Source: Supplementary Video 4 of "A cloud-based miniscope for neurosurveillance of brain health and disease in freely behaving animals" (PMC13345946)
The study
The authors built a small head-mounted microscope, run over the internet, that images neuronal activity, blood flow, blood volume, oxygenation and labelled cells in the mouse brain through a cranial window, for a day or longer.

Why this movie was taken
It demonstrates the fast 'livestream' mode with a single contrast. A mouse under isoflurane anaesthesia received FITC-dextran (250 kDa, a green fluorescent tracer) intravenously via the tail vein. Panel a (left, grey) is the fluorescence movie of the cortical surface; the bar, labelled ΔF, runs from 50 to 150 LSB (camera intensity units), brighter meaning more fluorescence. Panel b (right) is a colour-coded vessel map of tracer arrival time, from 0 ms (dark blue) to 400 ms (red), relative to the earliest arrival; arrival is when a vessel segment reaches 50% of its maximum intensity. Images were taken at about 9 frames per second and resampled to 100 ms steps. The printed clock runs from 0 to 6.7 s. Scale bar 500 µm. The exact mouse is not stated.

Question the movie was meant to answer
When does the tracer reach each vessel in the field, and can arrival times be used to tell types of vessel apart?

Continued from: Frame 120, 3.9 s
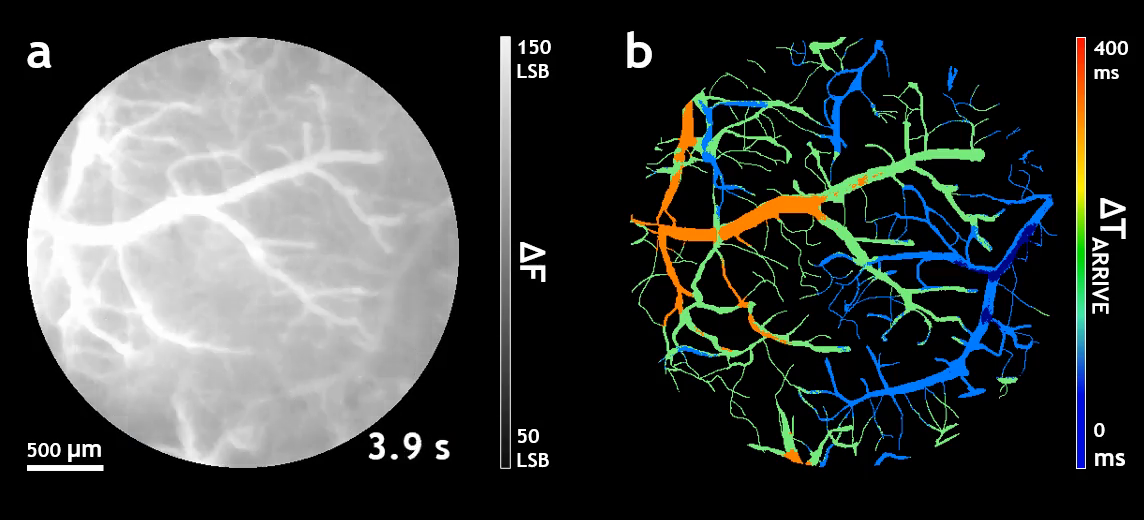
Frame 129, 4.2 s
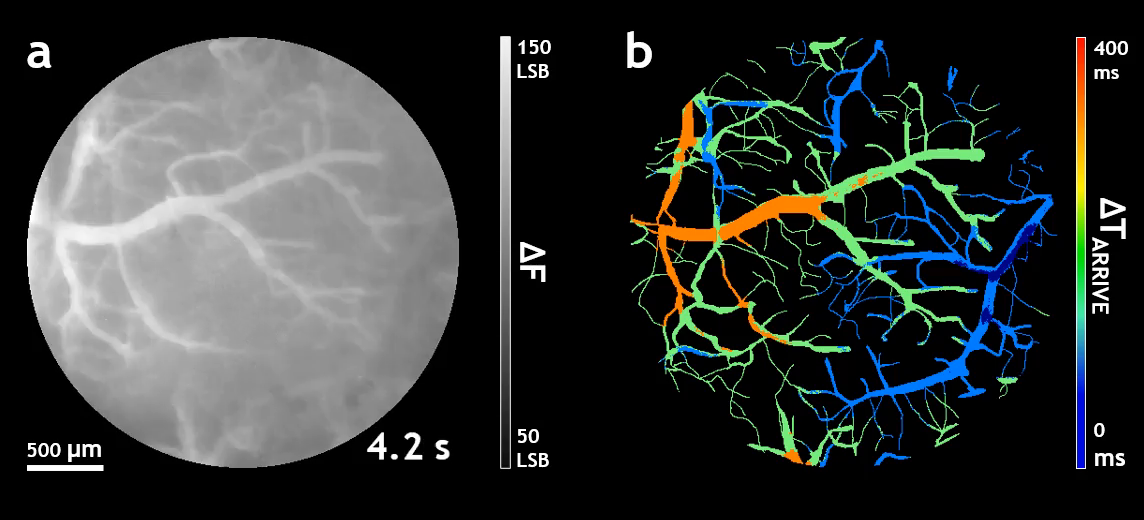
The cortical veins are now washing out in the order they filled, from upstream to downstream. The central vein's tributaries had already begun to dim by 3.9 s and fade clearly by 4.1-4.2 s. The stem leaves the display ceiling only at about 4.1-4.2 s, its confluence end before its outflow at the far side, which stays brightest. Blood with less tracer is probably entering from venules and pushing the remaining bolus along the stem. Because the ceiling hides the peaks, the stem's own decline may have begun earlier.

The small looping vessel that joins the trunk near the confluence now stands out about as brightly as the much wider upper tributary. If it is a venule, it probably drains slower capillary paths and is still delivering tracer, as its late filling suggested. Its brightness alone does not prove more concentrated plasma, because the wide vein also loses more of its light to haemoglobin.

The edge artery and parenchyma dim as well, consistent with capillary clearance and less scattered light. The tissue shows no growing halo around vessels, so there is no sign of leakage.

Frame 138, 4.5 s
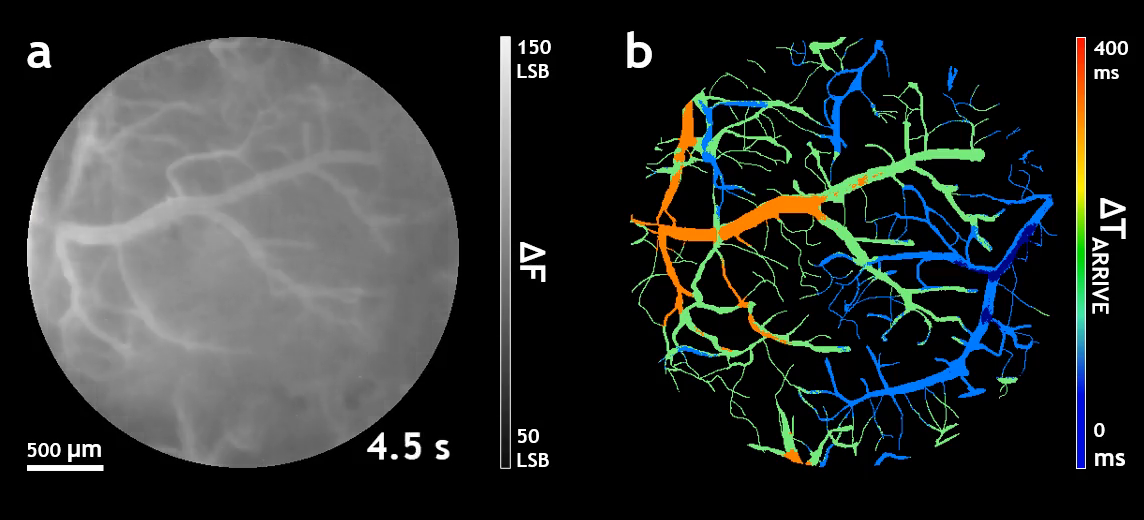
The central vein is now clearing along its whole length, so washout is well under way in the collecting stem. The stem loses more brightness than the tissue beside it, which means venous plasma is being diluted and the fall is not just less glare. The stem still outshines its large tributaries, preserving the upstream-to-downstream order. The late-filling vein at the far side fades too.

The small looping vessel fades less and now rivals the adjacent stem despite being much thinner. This strengthens the idea that it is a venule draining slower capillary paths. The stem beside the confluence again shows faint lengthwise streaks, probably unequally labelled streams from different tributaries.

The veins filled within several hundred milliseconds, but their clearance is more gradual. Capillary paths of different lengths and speeds probably spread the bolus, added to the spreading it underwent in the heart and lungs. Parenchyma keeps dimming without persistent halos, so leakage remains unsupported.

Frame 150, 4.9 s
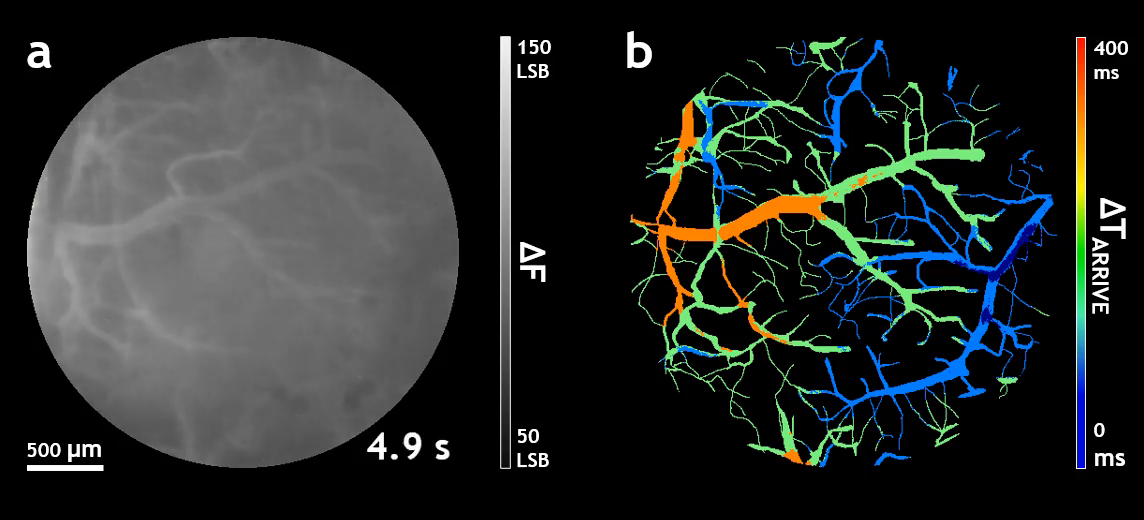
The central vein continues to clear from upstream to downstream as progressively less-labelled blood replaces the bolus. By 4.9 s both large tributaries are faint, the lower one almost blending into the tissue in its upstream reach, while the stem fades more slowly in contrast and still stands out toward its outflow. The small looping venule remains distinct, now outshining the much wider upper tributary. Its persistence through another 0.4 s further supports prolonged delivery from slower capillary paths.

The parenchyma dims steadily too, as expected if its capillaries and surface glare are losing signal together, and no halo persists around the vessels.

The edge artery stays poorly distinguished from tissue without regaining its pre-arrival darkness. Residual tracer in its plasma probably still offsets haemoglobin absorption: the first pass is ending, but the blood is not tracer-free. Early recirculation may contribute, although no second brightening appears. Fading contrast therefore marks dilution towards a labelled background, not slowing of flow.

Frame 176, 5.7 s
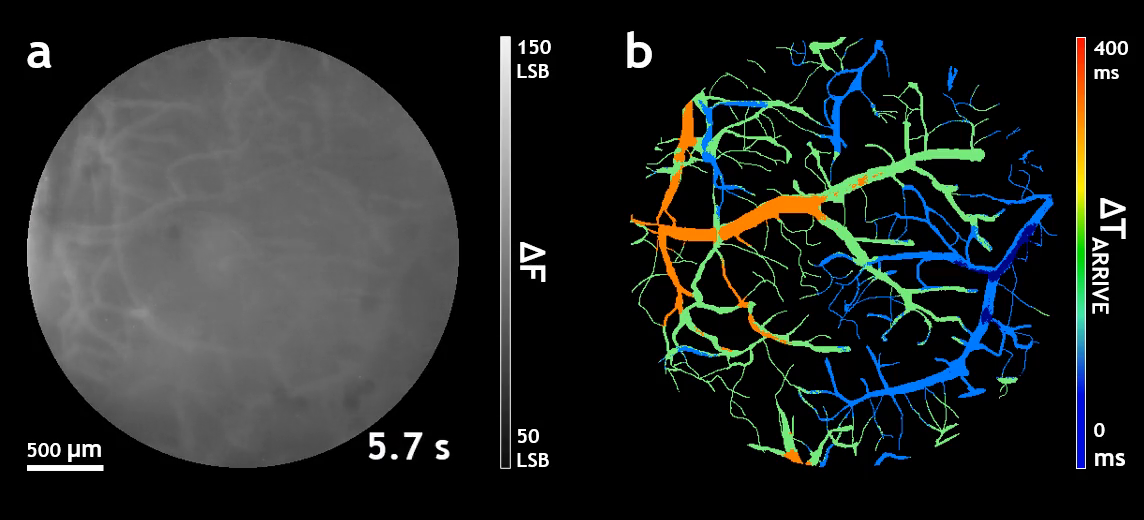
The central vein has lost most of its bolus, and what remains probably reflects its slowest inputs. The stem fades quickly until about 5.3 s, then more slowly, leaving paler margins around a duller core near its outflow. One thin bright margin continues downstream from the small looping venule along the adjoining wall. Laminar flow would keep this still-labelled blood beside that wall while the larger tributaries supply more dilute blood to the core. This streak is better evidence of prolonged delivery than the venule's own brightness. Slower flow near the wall, or stronger haemoglobin absorption through the thick core, could also leave both margins paler.

A diffuse bright patch and a round dark spot below the stem re-emerge as vascular signal falls. They were present before arrival and are probably background, not leakage.

The edge artery remains hard to distinguish, but it stops fading at about 5.2 s and has brightened very slightly by 5.6-5.7 s. This is consistent with residual tracer and perhaps the first of a returning fraction.

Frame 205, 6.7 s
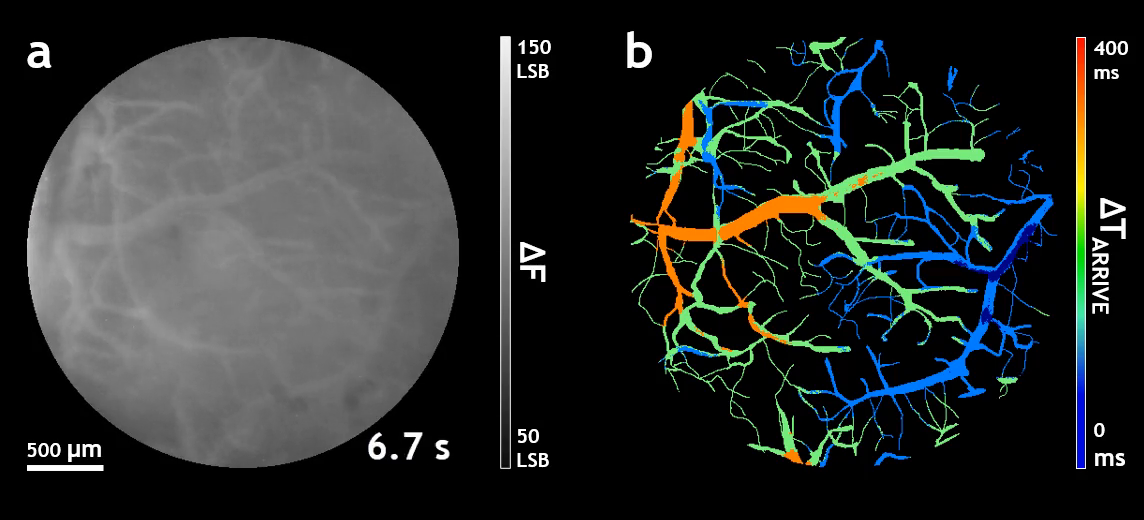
The cortex is now receiving a second, weaker wave of tracer, most likely the first bolus returning after a trip around the body. The edge artery and the other early-filling arteries gain contrast from about 5.7 s, and their fine branches sharpen by 6.1-6.2 s. Over the same time the central vein and its large tributaries all but vanish by 5.9 s, apart from the outflow end. The tributaries begin to regain contrast at about 6.0 s and the stem at about 6.1 s, and both tributaries are distinct by 6.7 s, repeating the artery-before-vein order of the first pass.

The arteries start to rise roughly 3.3 s after first arrival, plausible for the faster circuits of a mouse's body, and dye injected by tail vein in mice does give later peaks from recirculation (PMC3485229). A late fraction of the injection leaving the tail vein could look similar. The wave is fainter and less abrupt, as expected once tracer has mixed with more blood and spread through organs with different transit times. The parenchyma brightens modestly too, without spreading halos that would suggest leakage.

The small looping venule gains little contrast while the stem refills, consistent with its slower supply. The movie ends before this second venous wave clearly peaks.

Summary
The mouse cortex receives blood through pial arteries, passes it through arterioles and capillaries, and drains it through venules into pial veins. FITC-dextran, acting as a plasma label, showed this sequence. Until about 2.2 s the bolus was upstream, and the large vessels were dark, probably through haemoglobin absorption. From 2.3 s the edge artery and separate early-filling arteries lost this darkness together, and by 2.6 s they were bright. Parenchyma followed as capillaries probably filled, with scattered light contributing. Venous tributaries began gaining tracer around 2.7 s, and the central stem was mostly brighter than tissue by 3.1 s and wholly so by 3.2 s.

Overall signal peaked at 3.4–3.5 s. Arteries faded by 3.6–3.9 s, leaving veins bright; tributaries then dimmed from before 3.9 s and the stem visibly from about 4.1 s. Veins nearly vanished by 5.9 s, apart from the stem's outflow end. From about 5.7 s arteries, and from 6.0–6.1 s veins, brightened weakly again, probably through recirculation. No spreading halo suggested leakage, and no vessel clearly changed calibre.

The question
The movie answers this partly. It shows a clear order: arteries fill while veins are dark (2.6–2.9 s), then veins stay bright after arteries fade (3.9–4.2 s). The map places the edge artery and its branches at about 0–100 ms, venous tributaries near 200 ms and the collecting stem near 300 ms. Arrival time therefore separates the main arteries from the main vein. It does not classify every vessel: the distal artery crossing the trunk shares the tributaries' step, so connectivity and washout are also needed. Sampling of 100 ms leaves only about four steps, scattered light can shift half-maximum times, display saturation hides some peaks, and capillaries are unresolved. No independent marker confirms vessel identity.

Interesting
A small looping vessel joining the trunk lost its dark contrast later than the stem (3.1–3.2 s), then stayed bright while larger tributaries cleared (4.2–5.7 s), and a bright streak continued along the adjoining wall. It probably drains slower capillary paths into a laminar stream. I am moderately sure; slow flow near the wall and haemoglobin absorption in the thick core could contribute to the streak. Two-photon line scans and capillary transit measurements could test this.

A weaker artery-then-vein wave began about 3.3 s after first arrival. Recirculation is likely, and is reported after tail-vein dye in mice (PMC3485229), but late release from the tail vein is possible. Longer recording with simultaneous detection in a systemic artery, and varied injection duration, would distinguish them.

Arteries on opposite sides of the trunk filled almost together, suggesting separate inlets and perhaps a boundary between cerebral artery territories. I am fairly sure of separate inlets within the window, but not of their origins. Wider angiography could trace them, and briefly occluding one while mapping flow would reveal anastomoses.

